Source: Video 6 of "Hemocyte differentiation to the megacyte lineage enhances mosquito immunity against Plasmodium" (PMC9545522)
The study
The authors inject adult female Anopheles gambiae with double-stranded RNA to silence Cactus, a suppressor of the Toll immune pathway, and examine circulating hemocytes and their responses to bacteria and Plasmodium.

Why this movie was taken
It is the Cactus-silenced (dsCactus) half of a pair; the control, injected with dsLacZ, is a separate movie. Hemocytes were labelled by injecting Vybrant CM-DiI (red), a lipophilic dye taken up preferentially by granulocytes, one hemocyte class; it accumulates on intracellular vesicles, so cell outlines may not be fully shown. Four days after dsRNA, females fed on a healthy mouse and were imaged live through the cuticle 18-20 h later, with legs and head removed. Single panel, confocal, 40x; z-stacks with 1 µm steps, taken every 1 min, spanning from the circulating hemolymph to the midgut lumen. The printed clock runs 0 to 2 h, although the caption says 1 h 20 min. Scale bar 30 µm.

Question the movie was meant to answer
What do hemocytes look like and how do they behave over time inside a living mosquito when Cactus is silenced?

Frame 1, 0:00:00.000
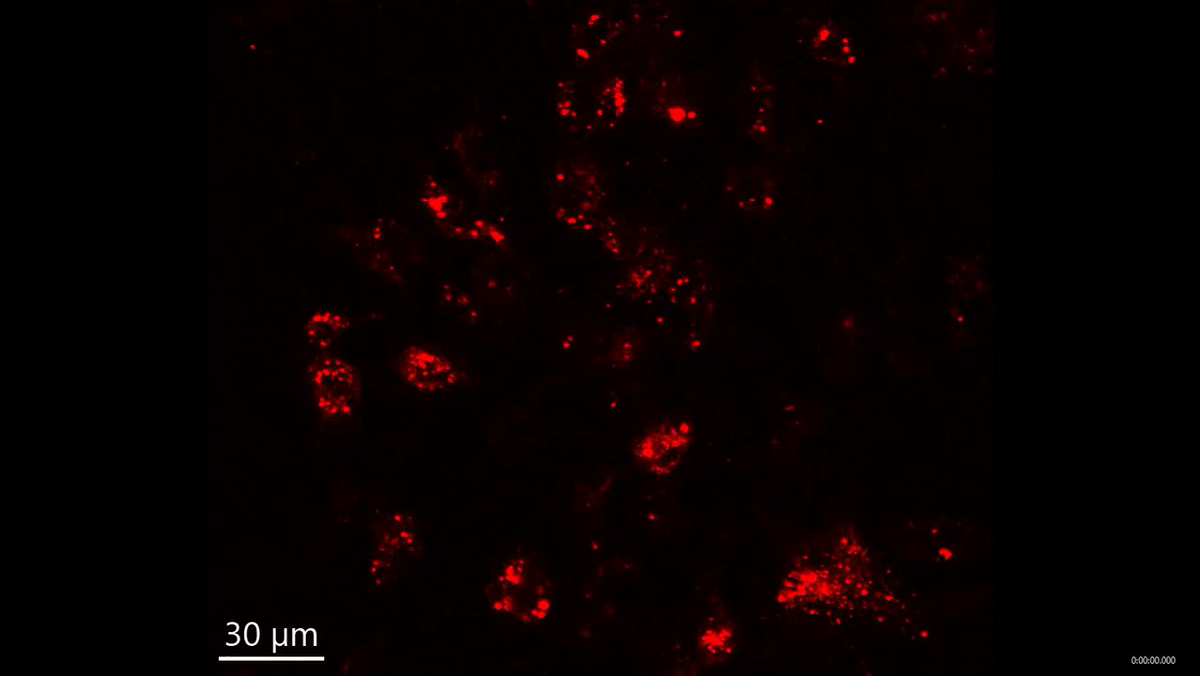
Granulocytes, the phagocytic blood cells of the mosquito, are being watched inside a living *Anopheles gambiae* female about 18-20 h after a blood meal. They either circulate in the hemolymph or sit on tissues, including the outer midgut wall that *Plasmodium* ookinetes must cross. This meal came from a healthy mouse, so no parasite is involved. Normally Cactus, an IκB-like inhibitor, holds the NF-κB factor Rel1 in the cytoplasm until Toll signaling triggers its destruction. Silencing Cactus should free Rel1 without infection, and the experiment asks how that changes hemocyte form and behavior.

Many granulocytes are already spread through the imaged depth as separate cells, most roughly 10-17 µm across. CM-DiI sits in their vesicles: several cells show a ring of bright puncta around an unlabelled center, probably the nucleus, while a few vesicles are swollen or clumped. One vesicle-packed body reaches about 30-40 µm, and could be a single very large, flattened granulocyte or several cells in contact, because the dye does not outline membranes. Scattered lone puncta may be vesicles of dim or out-of-plane cells, or shed material. One time point cannot show which cells are attached or moving, and the control is needed to attribute size to Cactus loss.

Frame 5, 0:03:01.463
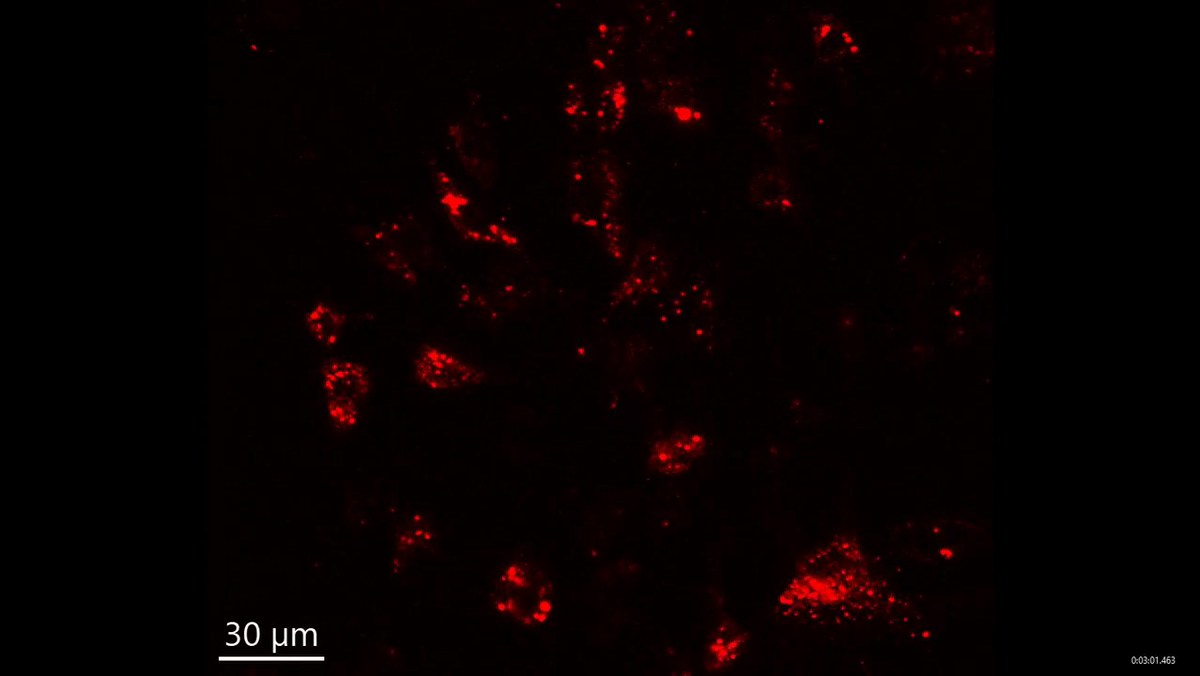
Most of these granulocytes are held on tissue rather than carried in the hemolymph: over three minutes each stays identifiable, and none is swept away. They fall into two groups. The very large vesicle-packed body, a ring-shaped cell at about the same level along the body and a few lone puncta hardly move, whereas many others shift the same way by about 3-6 µm. Such shared displacement is more likely slow movement of the organ beneath them, perhaps the gut, than many cells crawling in step.

A few cells also change form. One granulocyte draws out a tapered end, with vesicles extending into it. Another lengthens as its ring of vesicles gains a separate cluster at one end, while its small neighbour shifts slightly the opposite way. Cytoskeletal remodeling probably drives this, although tilting or a focus shift could contribute. The large body keeps its outline while its vesicles gather toward the middle, so it is firmly attached, but whether it is one cell remains open.

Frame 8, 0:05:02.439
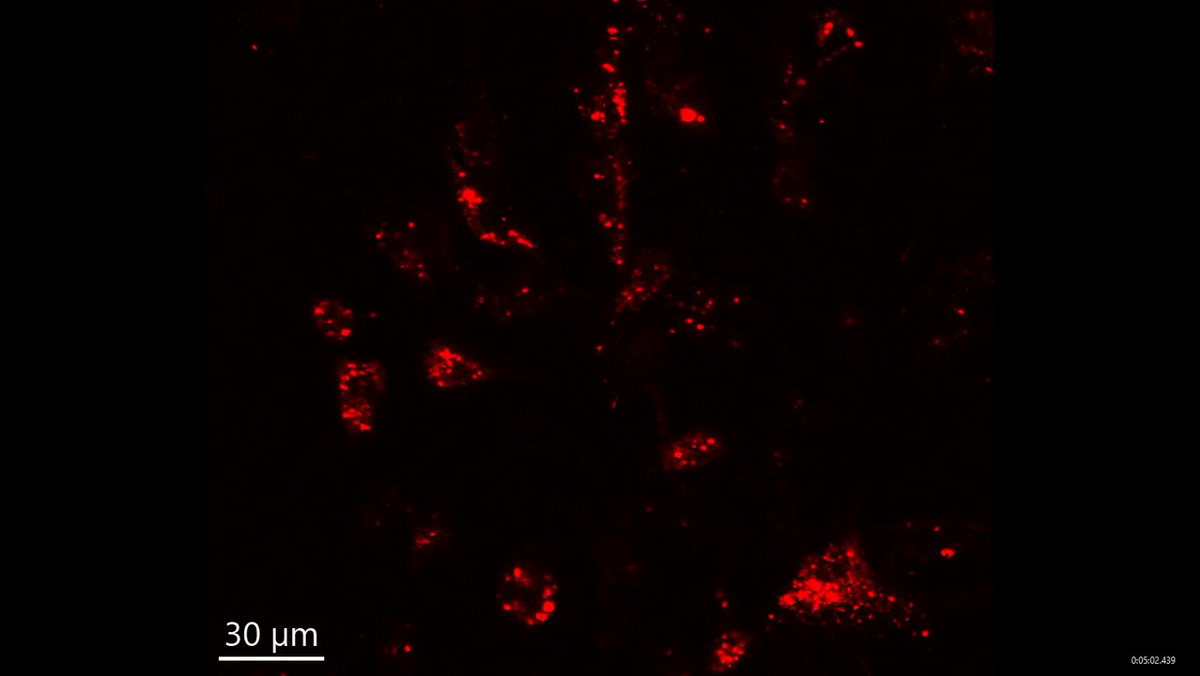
The granulocytes stay attached while the tissue under many of them keeps sliding. Cells scattered across one side of the view all move about 3-5 µm in the same direction, now joined by the small neighbour that had lagged behind, which strengthens tissue motion over independent crawling. The very large body and several lone puncta hardly move, so they probably rest on another layer.

The clearest change is in a row of elongated granulocytes whose vesicles formed two loose lines. The trailing line advances about 6 µm and the leading one only about 2 µm, so the cells narrow by roughly half into a nearly straight file. They are probably being pressed or tilted against something that moves less, such as a tissue fold, muscle fibre or tracheal branch, a common seat of attached hemocytes in other work (PMC3660217), although active elongation is possible.

A compact granulocyte near the middle dims by about a third while a faint strand appears behind it; it may be stretching, or sinking out of the imaged depth. The tapered cell keeps its shape, and vesicles rearrange inside the lengthened cell and the large body without their outlines changing much, which fits transport in anchored cells or small depth shifts.

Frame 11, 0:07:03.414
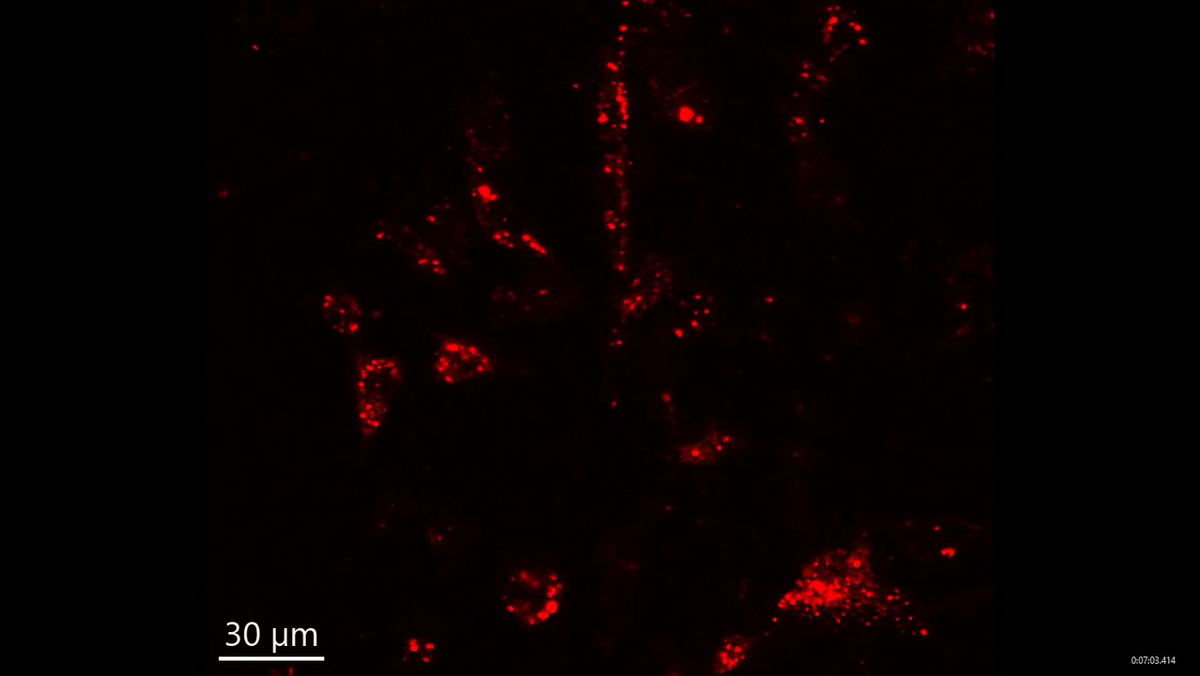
The granulocytes remain tissue-bound, and the sliding now separates layers that move at different speeds. Most cells on the moving layer advance another 2-5 µm, while the very large body and a few lone puncta stay put. On the flank beyond the file of narrow cells, a dim granulocyte and a separate punctum each travel about 10 µm the same way in two minutes. Two unrelated objects sharing that speed point to a faster-moving tissue rather than shed vesicles. Beside the file, a loose vesicle cluster compacts.

One flattened granulocyte moves 4-5 µm while a punctum at its trailing end holds still. That could be an anchored end, but other lone puncta hold just as exactly, so the cell may simply be sliding past a spot on the stationary layer. The previously lengthened cell moves about 5 µm and its blunt end narrows to a point, which could be drag on an attachment or active retraction. The tapered granulocyte becomes rounder, with vesicles encircling a clear center, unless tilt hides its extension.

The central granulocyte keeps dimming, and the strand behind it now ends in a bright punctum about 12 µm away, so it may be trailing a thin process as the tissue carries it.

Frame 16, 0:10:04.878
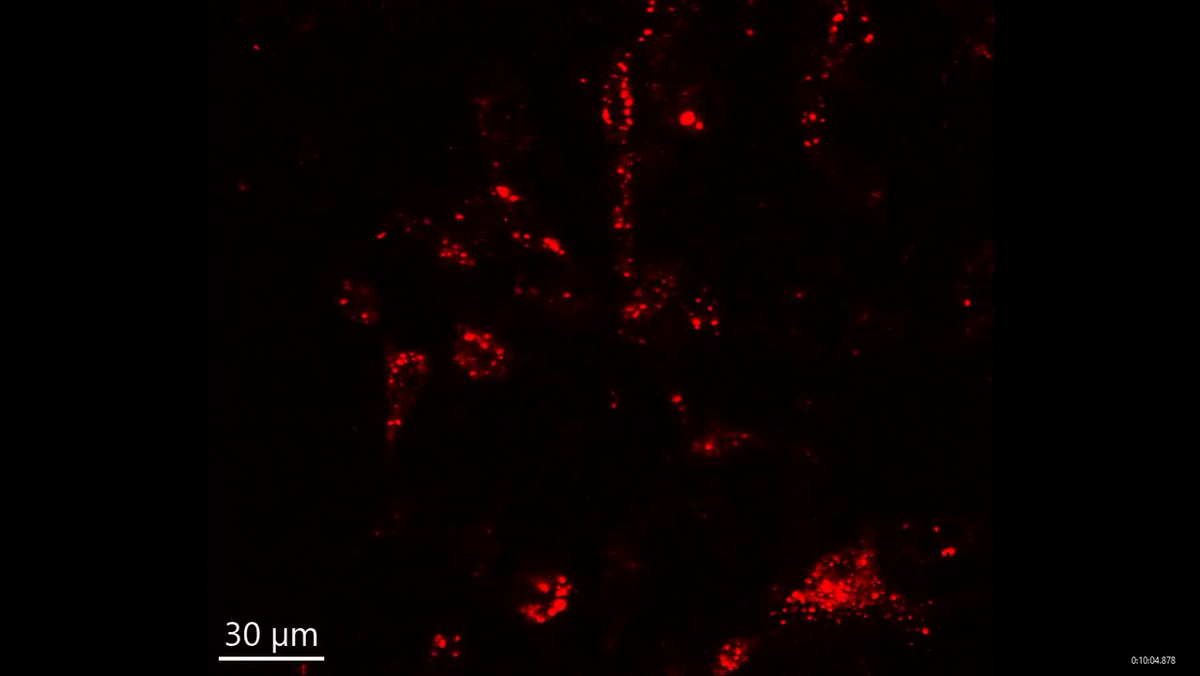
The granulocytes are still being carried on sliding tissue, at speeds that differ by layer. On the far flank, the dim granulocyte and the punctum travel another 9-11 µm in three minutes, about twice as far as cells near the lengthened granulocyte.

The flattened cell moves about 7 µm away from the motionless punctum, widening that gap from roughly 15 to 22 µm, but the small vesicles strung out behind it lead to a tip of its own, a few micrometres from the punctum. This weakens the idea of an anchored end; the cell is elongated, and the punctum probably lies on the stationary layer.

The lengthened granulocyte moves about 7 µm and draws out a thinner tail, leaving a few vesicles near the tip. A dragged attachment fits, but active crawling remains possible. The formerly tapered cell is now round with a ring of vesicles, showing that neighbours can change shape in opposite ways. Another ring-shaped cell contracts its vesicles into a crescent, unless it has tilted.

The file bends as its far end shifts about 6 µm and the rest only 2-3 µm. The very large body stays anchored while its vesicles redistribute slightly.

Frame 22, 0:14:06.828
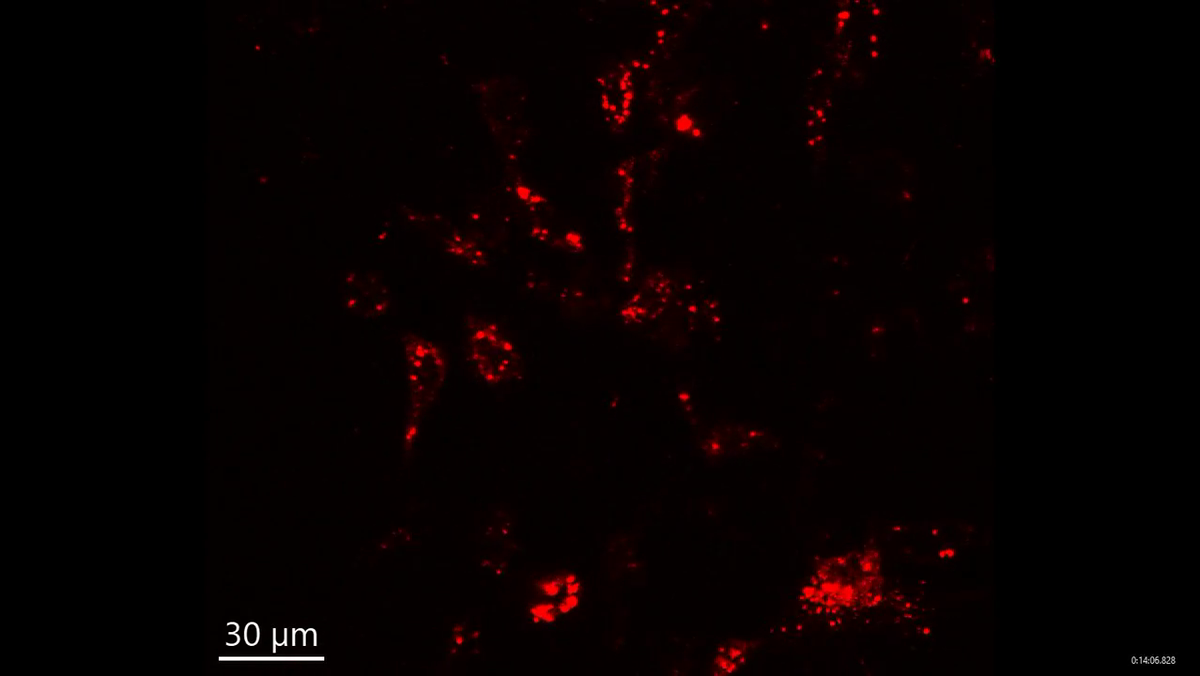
The granulocytes are still riding the sliding tissue, most moving about 3-6 µm the same way, but the very large body now changes on its own. In the last two minutes its trailing flank draws in by about 7 µm, leaving a few puncta behind along its base, while the far edge and outlying puncta beyond it stay put. Active retraction, or transport of vesicles inward from a thin margin, would fit. A depth shift could hide part of the margin. One bright pair beyond the far edge lies within a dim rounded outline, so it may belong to a neighbouring cell rather than to this body's margin.

The lengthened granulocyte grows from roughly 21 to 27 µm, yet its tail tip travels as far as its body. This weakens my earlier idea of a fixed trailing attachment and makes active extension or tilt more likely. The flattened cell's pointed rear tip now travels with it, leaving the motionless punctum behind, so that punctum was not its anchor.

The file kinks where its far end is carried sideways, and the adjoining cell broadens into an oval while the middle stretch holds, so the cells there are unequally anchored.

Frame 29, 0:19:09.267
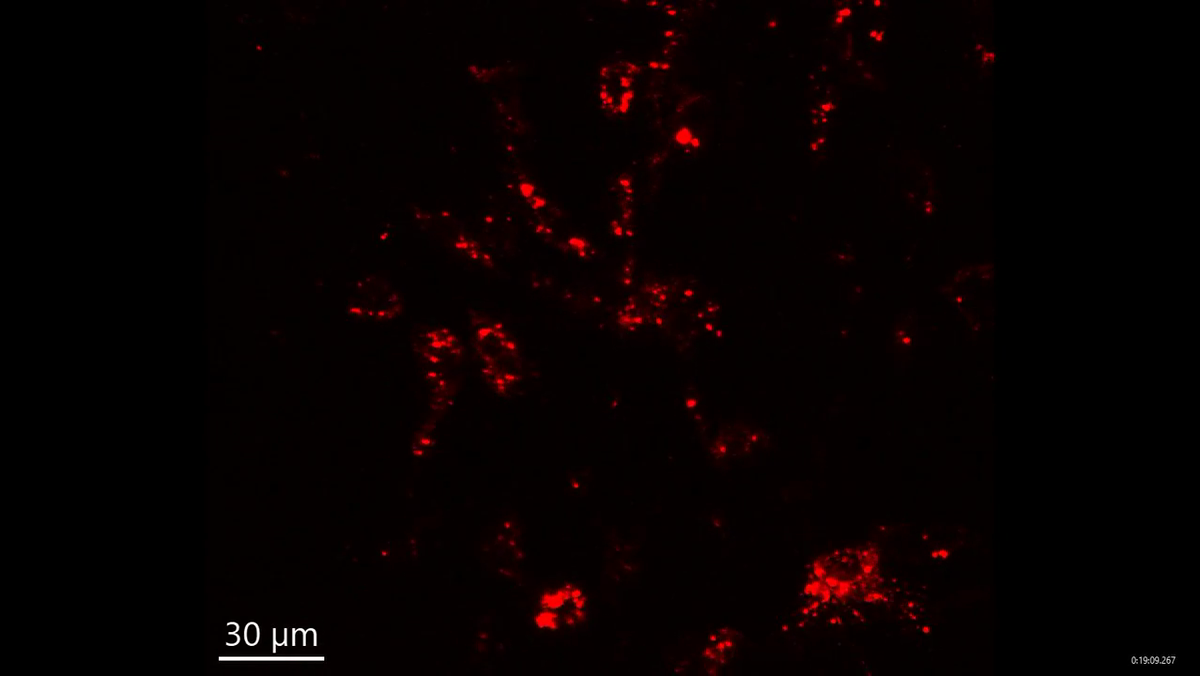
The granulocytes remain tissue-bound, but the carriage is slowing and becoming uneven. Most cells move only about 1-4 µm in five minutes, while two small vesicle clusters on the opposite flank shift 7-9 µm, one of them mainly in one step around 15-16 min. Uneven gut or muscle contraction would fit better than steady crawling. The gap between the flattened cell and the stationary punctum has nearly stopped widening, as expected if tissue carriage alone had opened it.

Two neighbouring granulocytes change in ways that displacement alone does not explain. The rounded one elongates from about 16 to 20 µm as the far side of its vesicle ring advances. In the long-tailed one, the blunt-end ring gathers into a clump and vesicles now occupy the neck, while the tail persists. Active remodeling and vesicle transport are likely, though tilt could contribute.

The very large body does not retract further. Its vesicles now surround a dim center, probably a nucleus, which favours one large cell slightly over a cluster. Puncta along its base mostly hold their places, consistent with a broad anchored margin, although spots on a stationary layer beneath it would look the same.

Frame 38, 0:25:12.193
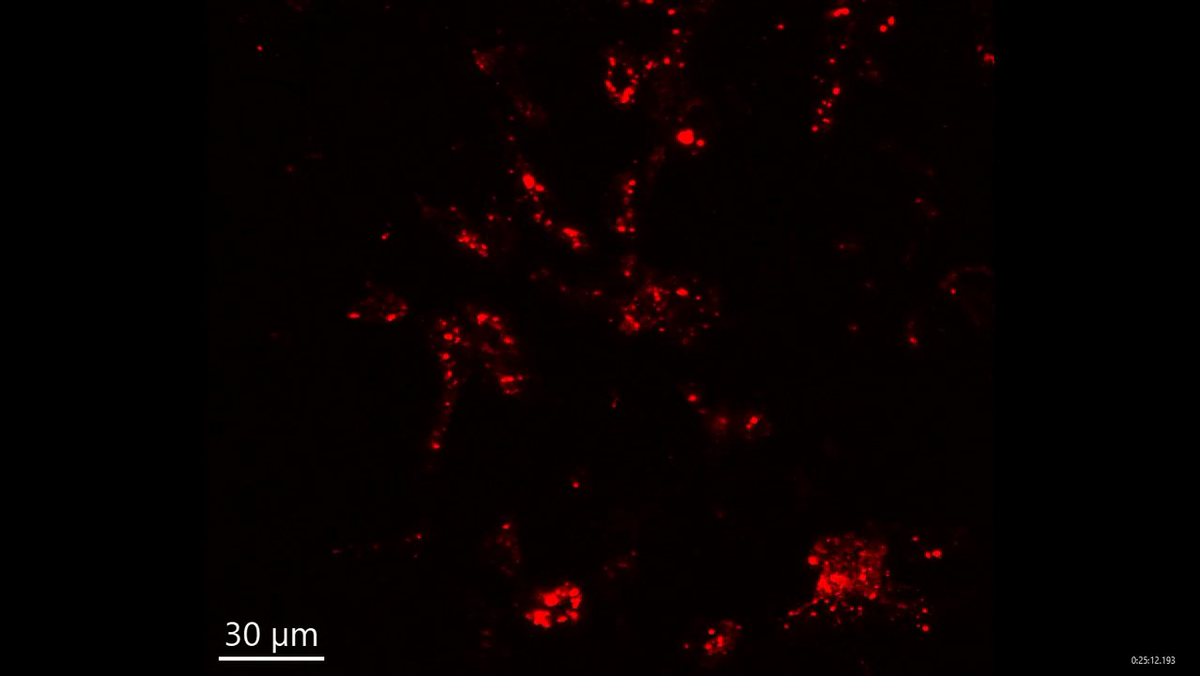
The granulocytes remain attached, but several reshape their interiors while tissue carriage stays slow. The long-tailed cell changes most in the first two minutes: the clump at its blunt end strings out into a single file of vesicles along a narrower body. Its rounded neighbour opens and lengthens slightly, from about 19 to 22 µm, and their vesicle-bearing ends nearly meet. That could be contact, but without membrane outlines I cannot tell. Transport along microtubules would fit the file, though tilt could mimic it.

In the very large body, fine vesicles fill the dim center I had called a nucleus, so that evidence for a single cell weakens. Its main mass shifts about 2-3 µm away from its base while the outlying puncta hold, joined to it by beaded lines. These look like anchored margins or retraction fibres, but are unproven.

A small pair of clusters jumps about 5-8 µm between 21 and 23 min while nearby puncta barely move, so local tissue contraction probably continues.

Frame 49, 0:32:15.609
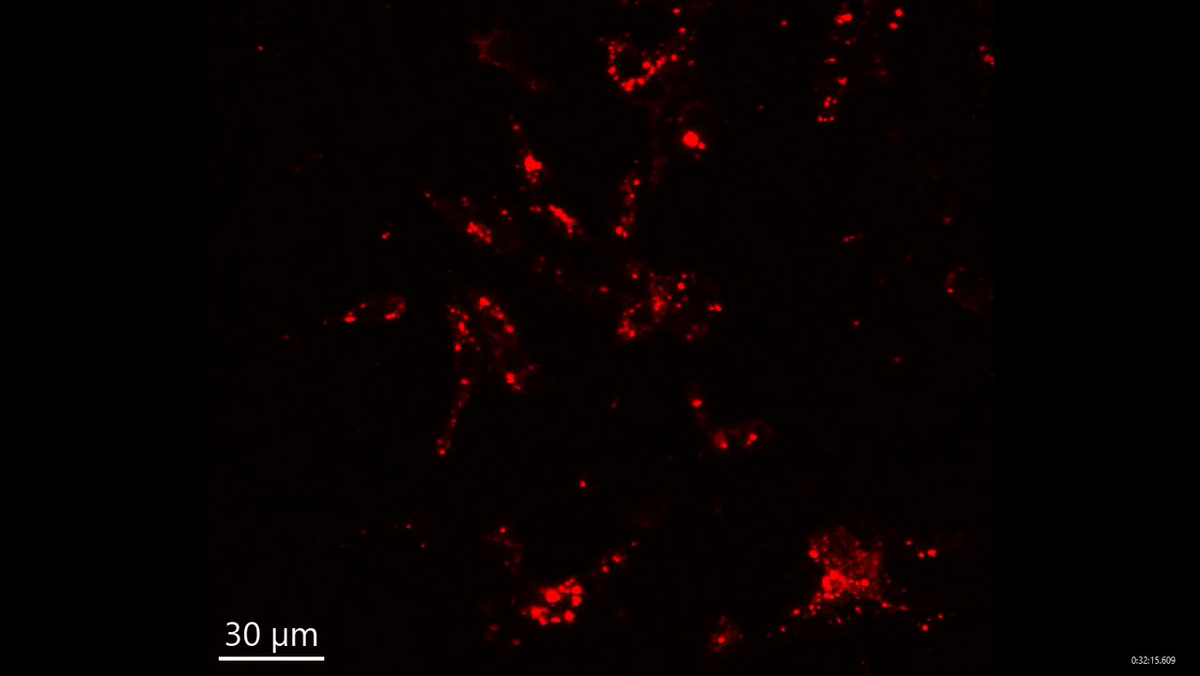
The granulocytes stay anchored, but several redistribute vesicles faster than the tissue carries them. The ring-shaped cell at the head of the file opens into a cup as its vesicles spread from about 10 to 23 µm across, meeting a neighbouring string of puncta. It may be spreading, or two overlapping cells may be aligning; without membrane outlines I cannot tell, and tilt could contribute.

In a chain of cells beside the file, vesicles bridging two clusters gather into the leading one by about 28 min, forming a compact rod and leaving a gap. This fits retraction of a thin process, or vesicle transport out of it.

The long-tailed granulocyte stretches by about 5-6 µm, to just over 40 µm. Its single file of vesicles breaks up as they regroup at the blunt end while the tail persists, so vesicle traffic seems reversible.

The chain moves about 5 µm one way while the pair of clusters that had jumped earlier moves back 4-5 µm in nearly the opposite direction, mostly between 29 and 31 min. Rigid tissue sliding cannot explain both, and the return fits a local contraction relaxing. The very large body holds its base and outlying puncta while its vesicles rearrange.

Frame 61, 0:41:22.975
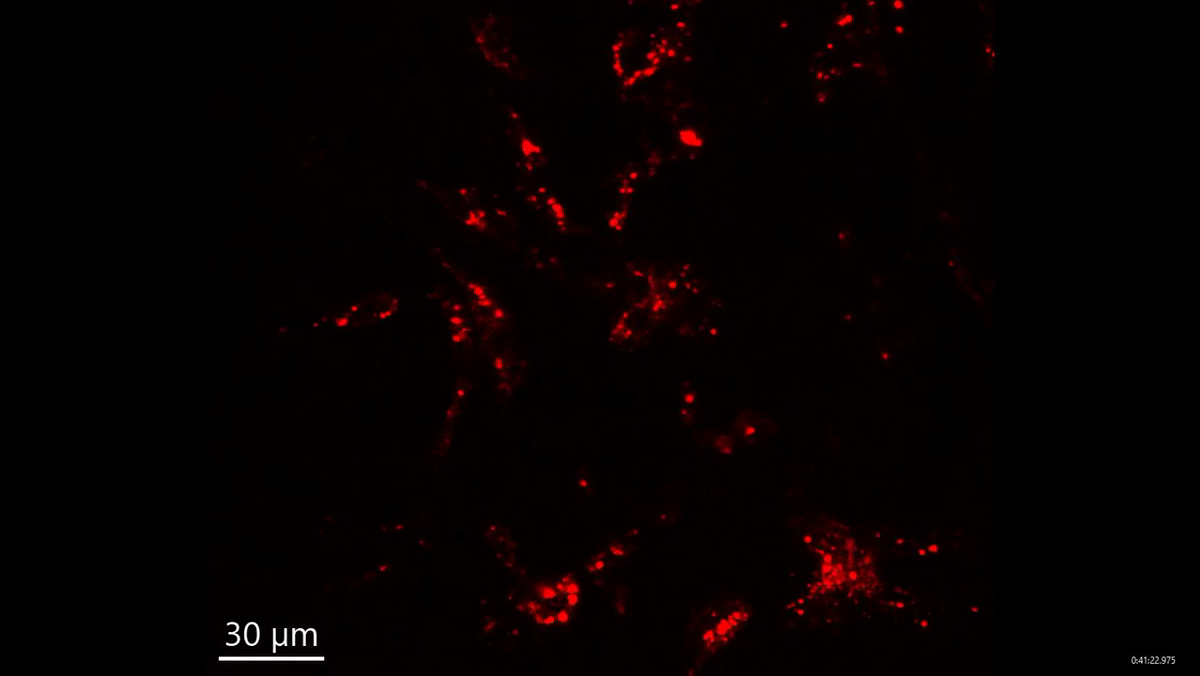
Two neighbouring granulocytes now behave in opposite ways. The formerly rounded one bears a thin, dim process on the side away from the other cell's tail. It is absent at 33 min, already present at 35 min in the next image, and then lengthens, so that its tip lies about 13 µm past the vesicles by 41 min; few vesicles enter it. This fits a slender, probably cytoskeleton-driven protrusion, although its start was not recorded. In the long-tailed cell, vesicles collect at the blunt end while those at the tail tip fade, leaving a dim shaft. That suggests transport back toward the body without full retraction.

The imaged depth changes between 33 and 35 min, where one time point is missing: lone stationary puncta vanish at once, and a small cell near the very large body brightens and widens into an oblique vesicle cluster. I would not call that recruitment, and part of the new process may also have come into view then.

In the chain beside the file, the compact rod loosens into a line of beads and turns as the leading cluster moves about 4-5 µm, so its compaction was reversible. The very large body keeps most of its outlying puncta in place, supporting stable anchorage.

